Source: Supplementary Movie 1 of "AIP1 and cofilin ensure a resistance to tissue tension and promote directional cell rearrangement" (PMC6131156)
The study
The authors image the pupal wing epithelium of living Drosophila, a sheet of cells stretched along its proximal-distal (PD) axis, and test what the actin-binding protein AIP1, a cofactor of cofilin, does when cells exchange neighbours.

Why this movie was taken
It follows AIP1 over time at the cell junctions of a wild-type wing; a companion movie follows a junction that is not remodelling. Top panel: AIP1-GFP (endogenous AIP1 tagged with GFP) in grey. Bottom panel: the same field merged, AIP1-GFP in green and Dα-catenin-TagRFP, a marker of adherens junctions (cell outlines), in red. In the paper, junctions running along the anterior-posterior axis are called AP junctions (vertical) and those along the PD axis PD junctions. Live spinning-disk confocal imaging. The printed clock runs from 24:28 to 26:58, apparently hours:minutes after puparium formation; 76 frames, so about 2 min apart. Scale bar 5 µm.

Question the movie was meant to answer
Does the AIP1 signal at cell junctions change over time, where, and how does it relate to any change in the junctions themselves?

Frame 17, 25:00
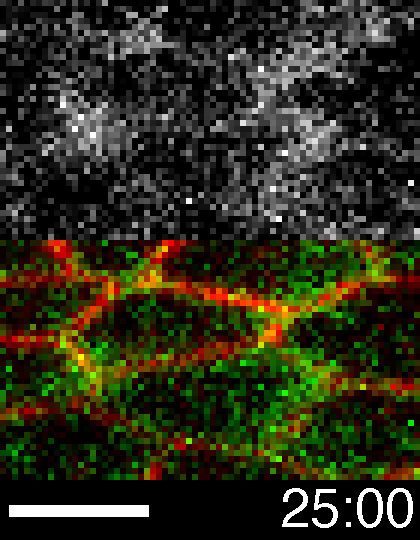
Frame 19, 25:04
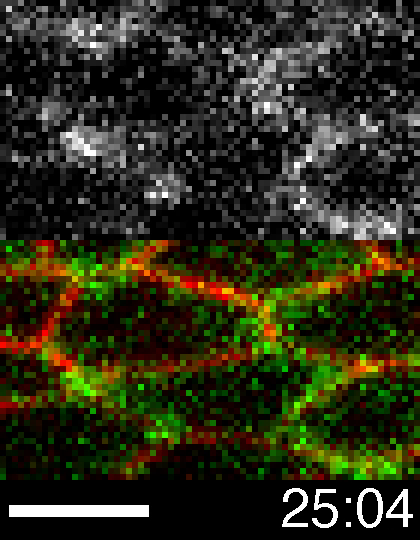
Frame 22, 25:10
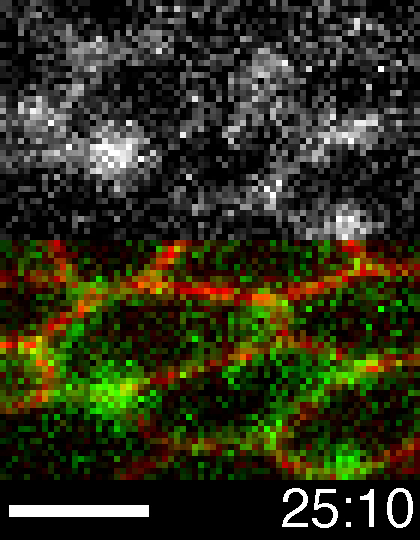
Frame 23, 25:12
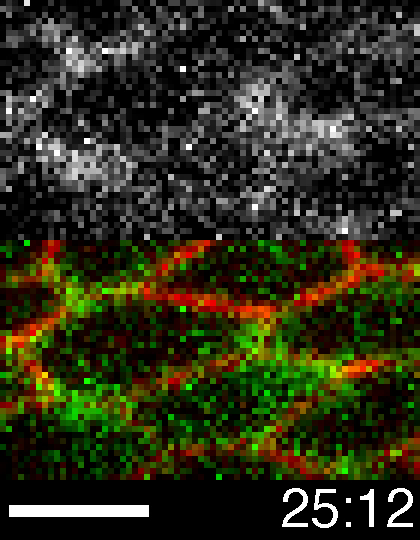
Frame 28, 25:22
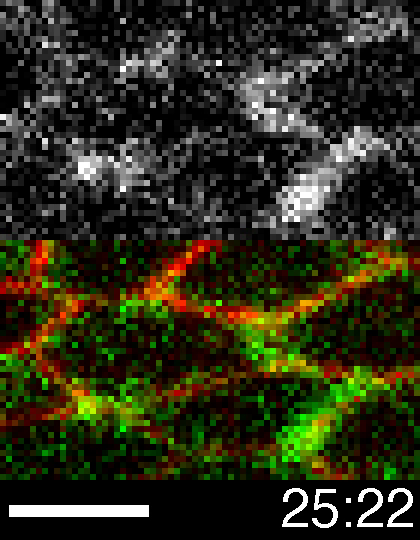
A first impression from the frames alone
AIP1 sometimes lights a continuous multicellular chain of contacts, not a single junction. Seen: at 25:04 AIP1 forms a nearly continuous curved line across several adjoining contacts and vertices. At 25:22 the central cell's AP junction and the side contact of the cell beneath brighten together; neither collapses then. At 25:00 several adjoining contacts already carry raised AIP1. Inference: AIP1 may respond to load transmitted along a row of cells, with only the weakest or shortest contact later giving way. That could explain bursts on contacts that do not collapse. Established elsewhere: actomyosin can form supracellular cables in epithelia. The small field, noise and a shared focus shift are alternatives.

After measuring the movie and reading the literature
AIP1 chains not shown to beat chance
In one living fly-wing movie the actin regulator AIP1 lights several joined cell contacts at once in two or three frames, but chains like this (12 counted, 9 give or take 5 expected) are not detectably commoner than chance, although this small field would miss a few rare real ones.

AIP1, a cofactor of the actin-severing protein cofilin, collects on junctions about to exchange in the stretched pupal wing. The first reader saw it light a row of joined contacts along the AP axis and suggested load carried along a row of cells. Load cannot be tested here: there is no tension readout, myosin reporter or cut.

The picture is there. With every outline tracked from Dα-catenin, most of the four-contact row is above the frame's junctional median in all three named frames, nearly all at 25:00. It is not saturation and does not follow red or interior signal as a focus change would.

Unity fails in two of the three. At 25:04 the linking contact is near its own average. At 25:22 the side contact has a genuine burst, 4.2-4.4 SD above its usual level and raised in the frames either side, but the AP junction is at its usual level. That junction is the shrinking one of Fig. 1e, gone some thirty minutes later, so its brightness is the paper's own result. The 25:00 strip holds up.

Are such strips commoner than chance? Among 76 frames of the main movie, chains of four well-covered contacts number 12 against 8.8±5.4 when each contact's history is shifted independently (p=0.25); Movie 2 has none. Several main-movie counts lean upward (p 0.09-0.14), and three planted chains are found only 36% of the time, so a few real events could hide.

AIP1 fluctuations share signal over about 1.5-2 µm, on one contact and across a vertex alike. Contacts meeting at a vertex do correlate, more along AP, but once vertex ends are trimmed this is indistinguishable from shuffled data (AP r=0.005, 13 pairs). Trimmed neighbours still lie 0.05-0.07 above distant pairs, so weak short-range coupling is open. Contacts two steps away, or on the same cell but not touching, show no positive correlation, which argues against frequent long chains and whole-cell flashes.

My reading (inference) is small, mostly independent bursts, many near vertices, over lasting AIP1 on the remodelling junction. The authors removed vertex pixels so that one spot would not count for every contact it touches.

The paper reports single junctions, not links between them, in the parts and figures read. Multicellular myosin cables, with Fimbrin's help, are established in the fly embryo; nothing here shows AIP1 doing likewise. What survives is one burst on one non-collapsing contact. A wider field with myosin II and a cut contact would settle it.

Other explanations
1. Load shared along a row makes AIP1 rise together (the reader's idea). For: frame 17 is complete; slight excess in chain counts; AP neighbours correlate more than PD ones before trimming. Against: AP excess gone after trimming (0.005, p=0.47) and reversed in Movie 2; no positive correlation two contacts away; no relay (lag-1 r 0.039 for neighbours, -0.004 for second). Load not measured. About 10%.
2. One cell's cortex or cytoplasm brightens, lighting its contacts together (5|7, 7|8, 7|10 border cell 7). For: geometry; green at frame 28 lies partly beside the red line. Against: non-adjacent contacts of the same cell are no more alike (-0.057, n=37) than contacts sharing no cell (-0.068, n=67); Movie 2 -0.092 (n=24) and -0.086 (n=31). About 5%.
3. Weak short-range coupling of neighbours beyond the vertex spot. For: the 0.05-0.07 excess after trimming. Against: distances unmatched; not different from shuffles. About 8%.
4. Focus, registration or display. Against: red and interior AIP1 do not follow. A whole-frame rise does contribute at frame 19. About 5% as main cause.

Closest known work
PMC6131156 (opened): nearest; same movie; AIP1 at single remodelling AP junctions under tissue tension; no chain claim. PMC11496784 (passages read): Coronin-1 at reconnecting junctions in the same wing and AIP1 inside rectangle-shaped myosin cables round a short junction; single junctions, not rows. PMC11888364 (passages read): Fimbrin at tricellular junctions and in multicellular myosin cables (three or more connected edges) in the fly embryo; vertices and chains under tension, but another protein and tissue. PMC12448320 (keyword search inside review): supracellular actomyosin; no AIP1 passage; only 'severing' hit concerns microtubules. PMC10112930 (abstract only): Zasp52 cables. Left as new: nothing established; only one three-frame AIP1 burst on one non-collapsing contact (10|11).

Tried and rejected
A distance-adjusted permutation first gave a neighbour effect (coefficient 0.166, p<0.001 main; 0.117, p=0.006 Movie 2). In Movie 2 it weakened to 0.067, p=0.088 after frame-mean removal; in the main movie it did not (0.177). Adjacent and non-adjacent pairs barely overlapped in distance (13.9 vs 19.7 px), and trimmed neighbours match shuffles. The earlier AP value of 0.100 after trimming used 9 pairs of longer-lived contacts; with 13 pairs it is 0.005. Planted z=1.5 chains were poorly recovered (0.18-0.50 main), so complete-coverage chains were planted. Second-neighbour correlation rarely detects rare bursts (power 0.03-0.22), so its absence only argues against frequent coupling. Halves of one contact correlate only 0.01-0.65: single contacts are not uniform units either. A check stopped with an error before Movie 2; redone in checks. A check gave no output; its pair test was rerun, its detrended pixel test was not.

